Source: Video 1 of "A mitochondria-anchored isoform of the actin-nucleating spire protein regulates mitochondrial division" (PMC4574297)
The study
The authors study Spire1C, a splice isoform of the actin-nucleating protein Spire1 that carries an extra exon (ExonC), in cultured mammalian cells. They ask where the protein sits in the cell, how it is oriented, and whether it has a role in mitochondrial division.

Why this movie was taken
It is a fluorescence protease protection assay in live human U2OS cells. Cells co-express GFP-Spire1C (green, GFP on the N-terminus) and OMI-mCherry (red, a mitochondrial intermembrane space protein used as the control for outer membrane integrity); overlap appears yellow. Digitonin (10 µM in the caption, 20 µM in the related figure legend) permeabilises the plasma membrane, and 4 mM trypsin digests protein it can reach; a tag behind an intact membrane is shielded. A label, "+digitonin +trypsin", marks treatment. Single merged panel; the printed clock runs from 00:00 to 02:45 (read as min:s), 166 frames, about 1 s apart. Scale bar 10 µm.

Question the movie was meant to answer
How does each of the two fluorescent signals behave when digitonin and trypsin are added, and is the N-terminal GFP tag accessible to the protease?

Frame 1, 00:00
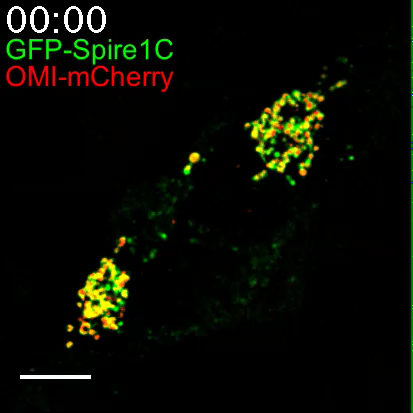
Mitochondria in these U2OS cells carry two tagged proteins whose positions relative to the outer membrane are about to be tested. OMI-mCherry lies in the intermembrane space, behind the outer membrane. Spire1C is an isoform of Spire1, which nucleates actin filaments through its WH2 domains; to build actin from the cytosolic pool, its N-terminal half should face the cytosol. Actin assembled at mitochondria is thought from other work to help Drp1 constrict and divide them, so this orientation matters. Digitonin will open the cholesterol-rich plasma membrane, ideally sparing the cholesterol-poor outer mitochondrial membrane, so that trypsin can reach only exposed tags.

No treatment is marked yet, so this is the baseline. GFP-Spire1C and OMI-mCherry overlap on many round or short mitochondria packed into two clusters, placing much of the brightest Spire1C at mitochondria. This overlap cannot tell which side of the membrane the GFP is on, because the compartments are closer together than light microscopy resolves. The mitochondria are already fragmented, possibly from overexpression or stress, though one frame cannot show why. Fainter GFP puncta without OMI lie between and around the clusters; they are probably Spire1C on vesicles, since Spire proteins also bind Rab-positive membranes, or in neighbouring cells expressing little OMI-mCherry.

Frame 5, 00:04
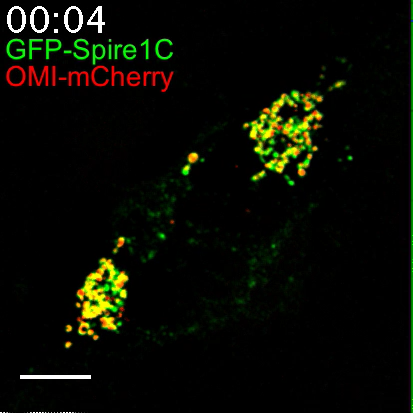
The cells are still in their untreated state, and neither protein visibly redistributes over these four seconds. GFP-Spire1C stays on the same round and short mitochondria, which keep their places within both clusters, and OMI-mCherry stays confined to them, as expected while the outer membrane holds it in. No mitochondrion can be seen dividing or fusing, which is unsurprising over so short a time.

GFP-Spire1C dims slightly at 00:02 but recovers a second later, probably from a brief focus change. Proteolysis would not reverse like that, so only a sustained loss should count as digestion. The steady signal also shows that imaging alone causes little bleaching over this interval.

The fainter GFP-Spire1C puncta surround a dark oval that is probably a nucleus, so the two mitochondrial clusters could belong to one cell rather than to neighbours; without a membrane marker this remains uncertain.

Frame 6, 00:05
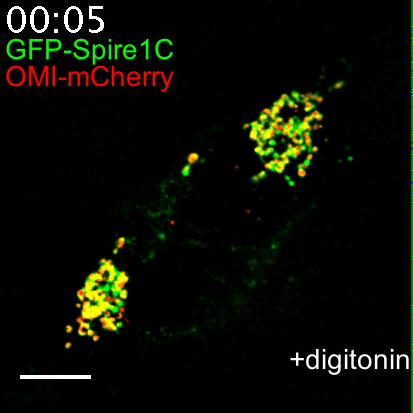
Digitonin has now been added, but the cells show no clear response within this first second. The detergent must still mix through the medium, insert into the plasma membrane and complex with cholesterol before holes open, which probably takes several seconds or more. GFP-Spire1C and OMI-mCherry remain on the same mitochondria in both clusters, so neither is being lost and the outer membrane still retains OMI. The fainter GFP-Spire1C puncta between the clusters look a little dimmer, but no more than in the earlier one-second flicker, so this is not yet leakage.

Only digitonin is marked so far, which makes this step a useful control. Once the plasma membrane opens, freely soluble GFP-Spire1C should diffuse out while membrane-bound protein stays. GFP that remains on mitochondria before trypsin is marked would therefore be firmly attached, and its later loss could be better ascribed to proteolysis than to washout.

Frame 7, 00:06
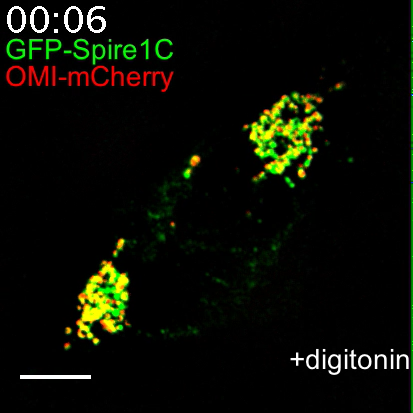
The cells still hold both proteins on the same mitochondria about a second after digitonin was marked, but the level at which they are imaged has probably jumped as the detergent went in. Mitochondrial GFP-Spire1C brightens by about 13 to 22% in both clusters within this second and OMI-mCherry by about 4 to 8%, while the fine GFP-Spire1C mesh between the clusters thins. Protein cannot accumulate on mitochondria that fast, and opposite changes in thick and thin parts of the cell fit a focus step or a slight change in cell height better than real recruitment or release. The change is larger than the flicker before treatment, so the brightness here should not be used as the baseline for digestion.

One mitochondrion beyond the far cluster looks poorer in GFP, probably for the same reason. The paired mitochondria between the clusters shift together by about half a micrometre, without separating or fusing, as if the cell were nudged by the added medium rather than moved by motors.

OMI gives no sign of leaking. Retained signal does not yet show that Spire1C is firmly bound, because nothing here reports when the plasma membrane opens.

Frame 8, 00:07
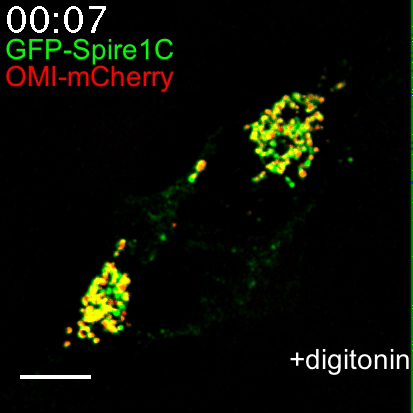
The cell is deforming locally, but neither protein shows a sustained loss. The paired mitochondria beside the cell's concave margin move about 1 µm further inward, while both clusters shift much less. The pair stays together and moves across the margin rather than along it, so the edge there is probably being pushed or pulled in. Flow from the added medium or early detergent stress could do this. A focus change may contribute, and one second cannot separate these causes.

Faint GFP-Spire1C now outlines that margin as a fine mesh reaching past the pair toward the far cluster, which strengthens the case that both clusters belong to one cell. The mesh may be Spire1C on internal membranes or in thin cytoplasm, and it gives no sign of GFP washing out.

OMI-mCherry remains confined to mitochondria, so outer membranes appear to be holding. The mitochondrion beyond the far cluster has regained its GFP, confirming that its earlier dip was flicker.

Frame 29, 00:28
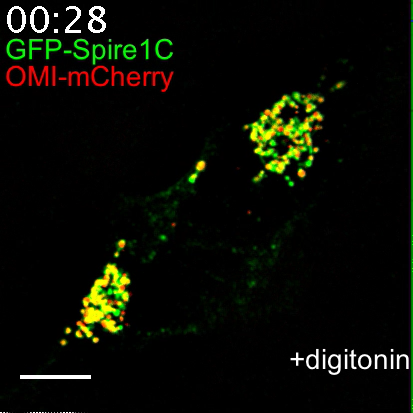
GFP-Spire1C stays on the mitochondria through about 20 seconds of digitonin, and OMI-mCherry stays with it in both clusters. If the plasma membrane has opened by now, which is likely but not reported by either marker, freely soluble GFP would have had time to diffuse out. The retained Spire1C is therefore probably anchored to the organelles. The fainter mesh along the cell margins also largely persists, at most slightly dimmer, which fits Spire1C on internal membranes better than a soluble pool. One isolated GFP punctum beside the far cluster vanishes early, but it could simply have left the focal plane.

OMI retention means the outer membranes are still holding. The mitochondria barely move: the outermost ones at the near cluster's tip shift outward by under 1 µm in the first few seconds, then settle, and the marginal pair keeps its new position. Such stillness could reflect loss of ATP through a permeabilised membrane, though these fragmented mitochondria were already quiet.

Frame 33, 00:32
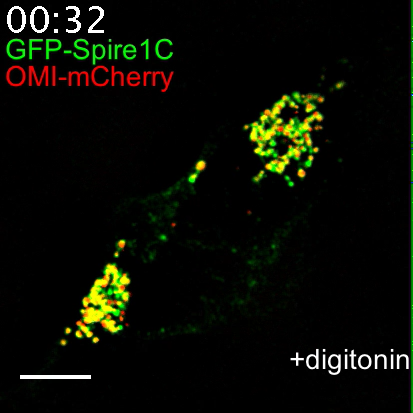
The cells are holding steady in digitonin: over these four seconds neither protein is lost, and no mitochondrion moves, divides or swells. GFP-Spire1C and OMI-mCherry keep their pattern in both clusters and in the marginal pair, so outer membranes still appear closed. The fine GFP-Spire1C mesh changes in detail from second to second but does not fade steadily, which adds to the case for membrane-attached protein, provided the plasma membrane has opened.

A few OMI-mCherry puncta between the clusters carry no detectable GFP and stay fixed. They may be mitochondria with little Spire1C or, since mCherry resists lysosomal degradation in other work, remnants in lysosomes. Beside the far cluster, a few bright GFP-Spire1C puncta show little OMI and are just as stable. This plateau gives a baseline for trypsin, against which a rapid, sustained GFP loss would stand out.

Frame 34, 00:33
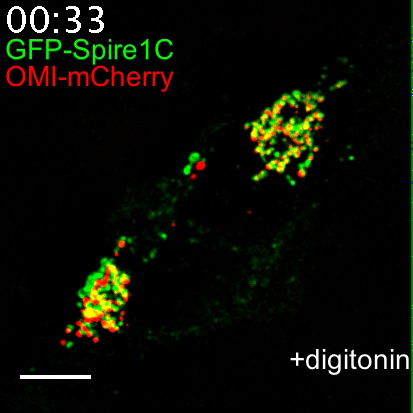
The cell itself probably has not changed: every OMI-mCherry mitochondrion stays where it was a second ago, at the same brightness, so the outer membranes still hold OMI. GFP-Spire1C appears displaced beside OMI, but this is probably neither Spire1C leaving mitochondria nor the cell deforming. The GFP image matches the one from 00:00, before digitonin: it has the same rounded margin, the same outward position of the marginal pair, the lower starting brightness, and the isolated punctum beside the far cluster that vanished just after digitonin. An early GFP image therefore seems to have been merged with the present OMI image, and this moment gives no reading of Spire1C.

The mismatch does show how far the cell has shifted since treatment began. The marginal pair lies about 1.4 µm and the near cluster about half a micrometre from their starting positions, while the far cluster has moved only about 0.2 µm. The near side of the cell was thus displaced or drawn in around the digitonin addition, and its mitochondria have held their new positions, still carrying OMI.

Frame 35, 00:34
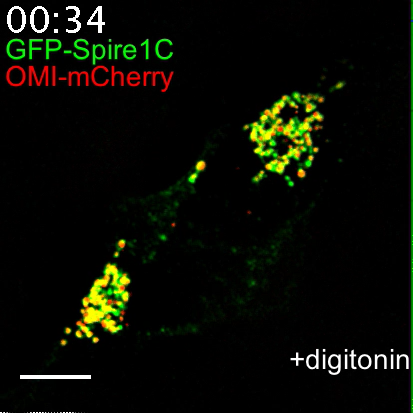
GFP-Spire1C is still on the mitochondria at the level it had at 00:32, about 30 seconds after digitonin was marked, and OMI-mCherry is unchanged beside it. Positions and brightness of GFP in both clusters, in the marginal pair and along the concave margin agree with 00:32 to within about 1%, so the single discordant GFP image at 00:33 was not an event in the cell. No movement, swelling or recoil needs explaining, and there is no sign here that another solution has just been added.

The fine GFP-Spire1C mesh is also as bright as at 00:32. Faint puncta around the far cluster that were visible at 00:33 belong to the early image and are not being lost now. Spire1C that stays put this long in detergent is probably held on membranes, provided the plasma membrane has opened. Confined OMI still argues for closed outer membranes. Neither protein shows digestion.

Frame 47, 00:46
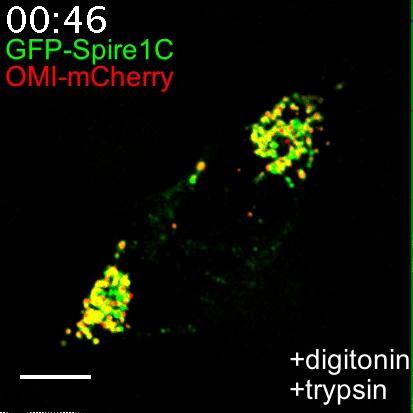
Trypsin was marked a second ago, and GFP-Spire1C has not yet been clearly lost from the mitochondria. Both proteins had held steady on them through the preceding ten seconds or so, with the fine GFP mesh starting to dim only in the last few.

The change on addition looks mostly like a shift in focus, much like the one when digitonin was added. Some outer mitochondria of both clusters dim in GFP and OMI-mCherry together, while others inside the far cluster brighten in GFP, and the OMI-only puncta between the clusters become brighter. Proteolysis would not brighten either tag. The marginal GFP-Spire1C mesh is down to about 70% of its earlier level, which could be the start of digestion of exposed protein but could equally be defocus. Bright GFP on the mitochondria may simply mean that trypsin has not had time to mix, enter and cut, and saturated signal could hide a small loss, so it does not yet argue for a shielded N-terminus. OMI remains confined, consistent with closed outer membranes.

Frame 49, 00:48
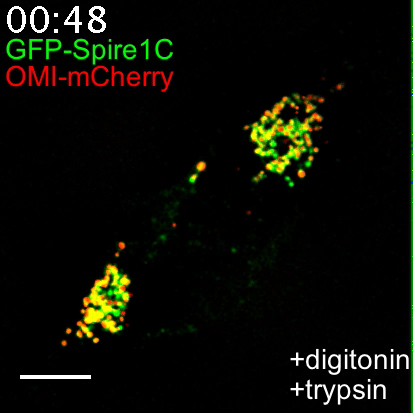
Trypsin now appears to be reaching GFP-Spire1C. Focus has returned since 00:46, so OMI-mCherry on the outlying mitochondria is back to about its earlier brightness, but their GFP is not. At the near cluster's outer tip and beyond the far cluster, GFP has recovered to only about 60% of its level before trypsin; the two mitochondria beside the near cluster's inner end lose GFP step by step, to about half, while OMI stays bright; and several on the far cluster's rim follow. Defocus alone cannot explain a loss confined to GFP.

The fine GFP mesh is fading even sooner than the mitochondria: less than half of it remains, and it kept falling after focus recovered. This supports the view that its earlier weakening included early digestion of protein lying thinly in the cytoplasm.

This is the first sign that the N-terminal tag faces the cytosol, with retained OMI indicating intact outer membranes. Mitochondria inside the clusters keep more GFP. Protease may reach exposed organelles first, or abundant Spire1C may simply take longer to cut; near-saturated signal could also hide early losses. The trend must persist to be convincing.

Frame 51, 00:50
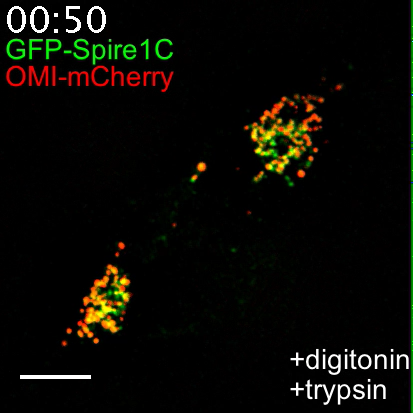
Trypsin is now stripping the GFP tag from Spire1C across most of the mitochondria, meeting the test of persistence set at 00:48. Loss continues at each step and moves beyond the outlying organelles: the near cluster's core, recently saturated in both signals, becomes dominated by OMI-mCherry, the far cluster's outer rim keeps little GFP, and the marginal pair is losing it too. The fine mesh is almost gone. OMI stays bright on the same mitochondria, so the outer membranes are holding, and focus drift or general bleaching cannot explain the selective loss.

Folded GFP resists trypsin in other work, so the protease may instead cut Spire1C or the linker, freeing GFP to diffuse out through the opened plasma membrane. Either route puts the tag on the cytosolic side. Residual GFP deep in both clusters, including spots with little OMI, is also dimming, which favours slower digestion over a shielded pool, though a protected fraction remains possible.

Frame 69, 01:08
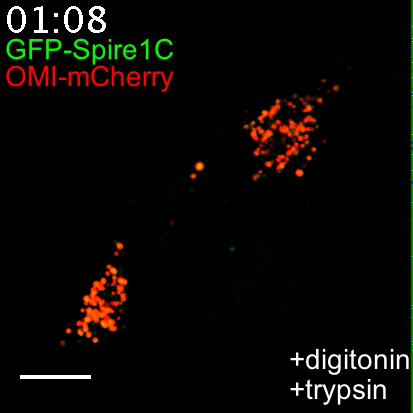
Trypsin has now removed nearly all accessible GFP from Spire1C, and the reaction has run down. Most of the remaining loss comes by about 00:53, including deep in both clusters; a weaker decline follows over several seconds, then little changes. Such a fast fall to a low plateau is expected when cleavable protein runs out. The cluster cores and the OMI-poor GFP spots beside the far cluster follow the outer organelles, so their lag was slower access or more protein to cut, not a large shielded pool.

OMI-mCherry stays bright and confined on the same, almost motionless mitochondria, so their outer membranes still exclude protease. The N-terminal GFP therefore faces the cytosol, placing Spire1C's nearby actin-nucleating domains where they could reach cytosolic actin; its C-terminus is untested here.

The larger marginal mitochondrion keeps some apparent GFP, either residual tag or mCherry bleed-through. One isolated GFP punctum between the clusters also persists, possibly sealed inside a vesicle.

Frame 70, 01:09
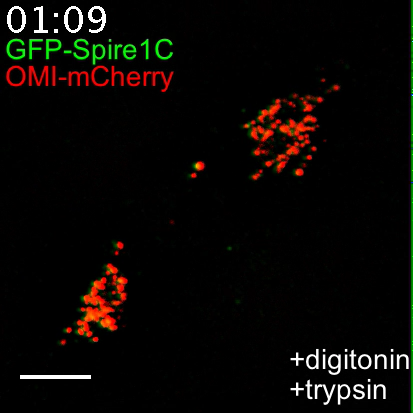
The cell is probably being shifted as a whole for a moment, and its proteins are not being rearranged. OMI-mCherry stays within about 0.1 µm of where it was, while the remaining GFP-Spire1C signal moves about 0.4 µm to the same side of every mitochondrion in both clusters and in the marginal pair. The isolated GFP punctum moves with it. Released or redistributing protein would not travel in one direction by one distance across separate organelles. The dish or stage probably moved during the GFP scan; unlike the mismatch at 00:33, this GFP image matches its neighbours in time once the shift is allowed for, so it is not an earlier picture.

The offset shows that weak GFP-channel signal remains on most mitochondria, not just the larger marginal one I singled out at 01:08. It could be uncut or protected tag, or mCherry bleed-through, which would also shift if it was recorded in the GFP scan. OMI remains confined, so the outer membranes still appear intact and the N-terminal orientation stands.

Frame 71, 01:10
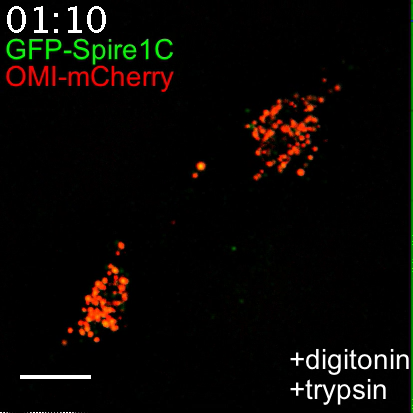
The cell has settled after the brief whole-field displacement, and trypsin causes no further visible loss in this second. The GFP-channel signal shifts back by about 0.6 µm and OMI-mCherry by about 0.2 µm in the same direction, so the two again coincide on mitochondria in both clusters and in the marginal pair. Protein released from the organelles could not reassemble on each one like this, which supports dish or stage movement during the GFP scan.

The realigned GFP-channel signal is weak, fairly even across mitochondria and strongest on bright ones such as the larger marginal organelle. That would fit mCherry bleed-through, though uncut or shielded tag remains possible. Bleed-through cannot explain the isolated GFP punctum between the clusters, nor the few faint GFP spots beside them that lack detectable OMI; some GFP has therefore escaped removal, perhaps inside vesicles. OMI stays bright and confined, so the outer membranes still appear to exclude protease.

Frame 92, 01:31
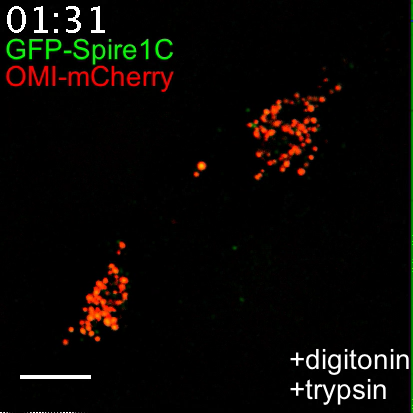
The digestion has reached its end point: over these 21 seconds trypsin removes little or no further GFP from Spire1C, and OMI-mCherry stays on the mitochondria. About 45 seconds have now passed since trypsin was marked, several times longer than most of the GFP loss took. Had the outer membranes opened widely, OMI's tag should probably have been cut free or degraded too, so its persistence strengthens the case that they still exclude protease.

The far cluster looks slightly sparser as some mitochondria dim gradually, but one at the near cluster's tip brightens. This mixed pattern fits a slow focus drift better than outer membrane rupture. No mitochondrion clearly swells, divides or moves.

The weak GFP-channel signal on mitochondria holds steady alongside OMI, consistent with bleed-through or a small protected pool. The isolated GFP punctum and the OMI-poor spots beside the far cluster also survive, which makes slow digestion less likely and enclosure in vesicles more plausible.

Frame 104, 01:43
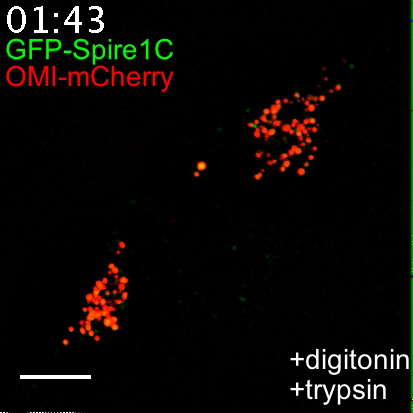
The system stays at its digestion end point: nearly a minute after trypsin was marked, OMI-mCherry is still confined to the same motionless mitochondria. The outer membranes therefore still appear closed to protease, and the cytosol-facing N-terminus of Spire1C remains the best explanation for the earlier GFP loss.

The only drift is slight. GFP-channel signal across the two clusters falls by about 15%, with a clearer loss at the near cluster's inner end, and OMI in the same areas falls by roughly 5 to 10%. On mitochondria whose OMI is not saturated, the two signals keep nearly the same ratio. Shared dimming of this kind fits a slow focus drift, and it would fit mCherry bleed-through as the source of much of the residual signal; it does not call for further trimming of Spire1C, although slow bleaching could add to it. Nothing collapses abruptly as a rupture would predict, and the larger marginal organelle keeps its GFP-channel signal.

The OMI-poor GFP spot at the far cluster's edge and two faint puncta between the clusters persist, still consistent with protection inside vesicles. Other faint GFP specks come and go and are not events.

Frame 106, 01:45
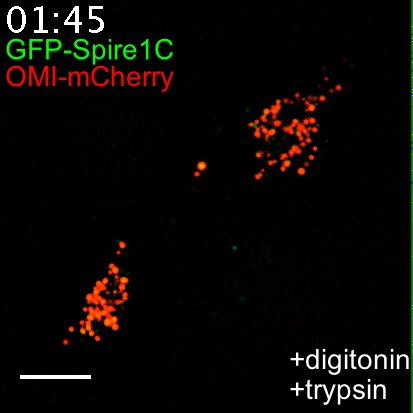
The digested state persists: OMI-mCherry is still held in the same mitochondria about a minute after trypsin was marked, and none visibly moves, swells or divides. A brief change of focus at 01:44 gives a useful test. OMI on the outermost mitochondrion at the near cluster's tip dims sharply, as a rupture might cause, but recovers a second later. Lost OMI could not be replaced that fast, so the organelle probably left focus. In the same second many mitochondria deeper in both clusters brighten in both channels, OMI by about 7% and GFP-channel signal by about 25%, and the one at the near cluster's inner end regains nearly twice its GFP-channel signal.

Trypsin cannot be undone, so signal that returns was never digested. At least part of the slow dimming by 01:43 was therefore focus drift, not trimming of Spire1C or loss of OMI.

The two faint GFP puncta between the clusters respond oppositely: the isolated one brightens while the other fades almost to background, as expected of objects at different depths. They and the weaker OMI-poor spot at the far cluster's edge remain candidates for GFP protected inside vesicles.

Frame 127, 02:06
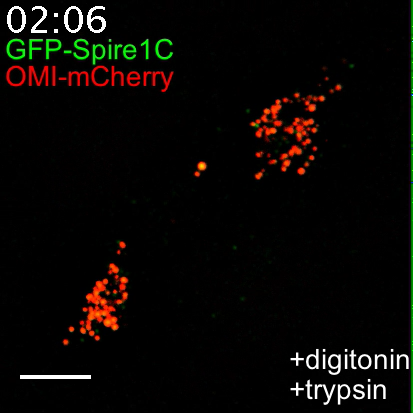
The digested state holds for another 21 seconds, to about 80 seconds after trypsin was marked. OMI-mCherry remains on the same stationary mitochondria in both clusters and in the marginal pair, so the outer membranes show no sign of progressive failure from detergent or protease. Small changes in OMI brightness, with some far-cluster mitochondria slightly fainter, remain within focus drift or mild bleaching.

GFP-Spire1C does not return to the mitochondria. The larger marginal organelle keeps a higher GFP-channel signal relative to OMI than most others, which favours some residual tag there over bleed-through alone, although saturated OMI could distort that comparison.

The OMI-poor GFP spots at the far cluster's edge persist, and the faint punctum I said at 01:45 had nearly faded is visible again, so its dimming was probably focus rather than digestion. The isolated punctum is now weaker, perhaps for the same reason. Enclosure in vesicles remains plausible but untested.

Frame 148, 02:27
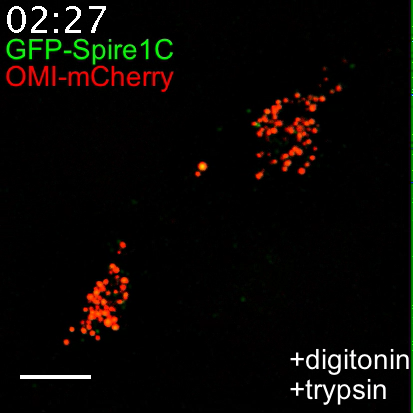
Spire1C and OMI remain in the digested state, about 100 seconds after trypsin was marked. OMI-mCherry is still confined to the same mitochondria in both clusters, so their outer membranes continue to hold through long exposure to detergent and protease. GFP-Spire1C does not return to these organelles, and none visibly divides, swells or moves on its own; a shift of about 0.1 µm shared by both clusters and the marginal pair is probably slight stage or cell drift. Some far-cluster mitochondria look a little fainter in OMI, without the abrupt loss expected from rupture.

The larger marginal organelle keeps its relatively high GFP-channel signal, so any residual tag there is no longer being measurably cut. The OMI-poor GFP spot at the far cluster's edge also persists. Between the clusters, one faint GFP punctum weakens early and stays near background while another remains visible, so focus drift or slow loss of a few tags is still possible, and protection inside vesicles remains a guess.

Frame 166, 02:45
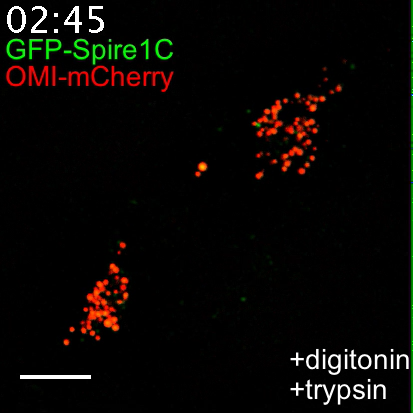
Spire1C and OMI stay at the same end point until the movie ends, about two minutes after trypsin was marked. OMI-mCherry remains in the same stationary mitochondria in both clusters and the marginal pair, and GFP-Spire1C does not return to them. The larger marginal organelle and the OMI-poor spot at the far cluster's edge keep their GFP-channel signal, so whatever remains there is not being measurably cut. Fainter GFP specks between the clusters only flicker.

The whole sequence answers the question: GFP survived about 40 seconds after digitonin was marked, then fell within seconds of trypsin being marked, while OMI persisted. Spire1C is therefore probably attached to mitochondria with its N-terminus facing the cytosol, where its actin-nucleating domains could work.

Two limits remain. OMI's persistence reports closed outer membranes only if breakage would release OMI or expose its tag to trypsin, which this movie does not test. Nor does the movie show actin assembly or mitochondrial division.

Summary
Spire1C sits on mitochondria in these U2OS cells with its N-terminus exposed to the cytosol. At 00:00, GFP-Spire1C and OMI-mCherry share round or short mitochondria in two clusters, with fainter Spire1C between them. Digitonin is marked at 00:05. Within two seconds the near margin draws in and the focus steps, with the mitochondria brightening; Spire1C then persists on them for about 40 seconds, as expected of anchored protein if the plasma membrane opens early in that period. At 00:33 the GFP image repeats the one from 00:00 and reports no event; the whole-field shift at 01:09 is probably mechanical.

Trypsin is marked at 00:45. The thin Spire1C mesh falls first, to half by about 00:48; outlying mitochondria lose GFP while keeping OMI, the cluster cores follow by 00:50, and most loss is over by about 00:53. Trypsin does not cross intact plasma membranes, so digitonin had probably opened the cell by then. A weaker decline leads to a plateau by 01:08, probably because the cleavable tag is used up. OMI stays on nearly motionless mitochondria until 02:45, consistent with outer membranes that still exclude protease.

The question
Digitonin alone removes neither mitochondrial signal (00:05 to 00:45). After trypsin, GFP-Spire1C falls sharply (00:48 to 00:53) and does not return, while OMI-mCherry persists. OMI dims slowly by about 20% after 01:08, at least partly from focus drift, since both signals rebound briefly at 01:44. The N-terminal GFP tag is therefore accessible to protease and faces the cytosol.

The movie answers this clearly for most mitochondrial Spire1C in this one field. Companion movies of the ExonC fragment agree: N-terminal GFP falls to about a quarter of its starting ratio to OMI after trypsin, whereas C-terminal GFP keeps its ratio, so trypsin treatment does not itself remove GFP signal. This movie lacks a trypsin-only control, a plasma membrane marker and a test that OMI is lost when outer membranes break. It does not locate the C-terminus of full-length Spire1C, or show actin assembly or division.

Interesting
1. Outlying mitochondria lose GFP one to two seconds before the cluster cores (00:48 to 00:50). Crowding may delay protease, or cores may hold more Spire1C: later loss goes with brighter starting GFP, though saturation could delay its apparent onset. The order is fairly clear, the cause uncertain. Unsaturated imaging, with per-organelle decay rates compared against starting signal, could separate these.

2. Some GFP-channel signal survives to 02:45, on the larger mitochondrion of the marginal pair and in spots lacking obvious OMI at the far cluster's edge and between the clusters. One isolated punctum fades after 02:06, through focus or slow loss. Survival of the others is fairly clear; enclosure in vesicles is a guess. On the mitochondria, mCherry bleed-through could contribute. OMI-only cells would measure bleed-through, and trypsin with Triton X-100, alongside endosome and lysosome markers, would test shielding.

3. The faint Spire1C mesh away from mitochondria mostly survives digitonin, though slightly dimmed, then vanishes with trypsin about two seconds ahead of the mitochondrial signal. It may be a second membrane-bound, cytosol-facing pool on ER or Rab-positive vesicles. Confidence is moderate, because focus shifted as trypsin was added. ER and Rab11 markers, plus a soluble fluorescent protein to report washout, would test this.

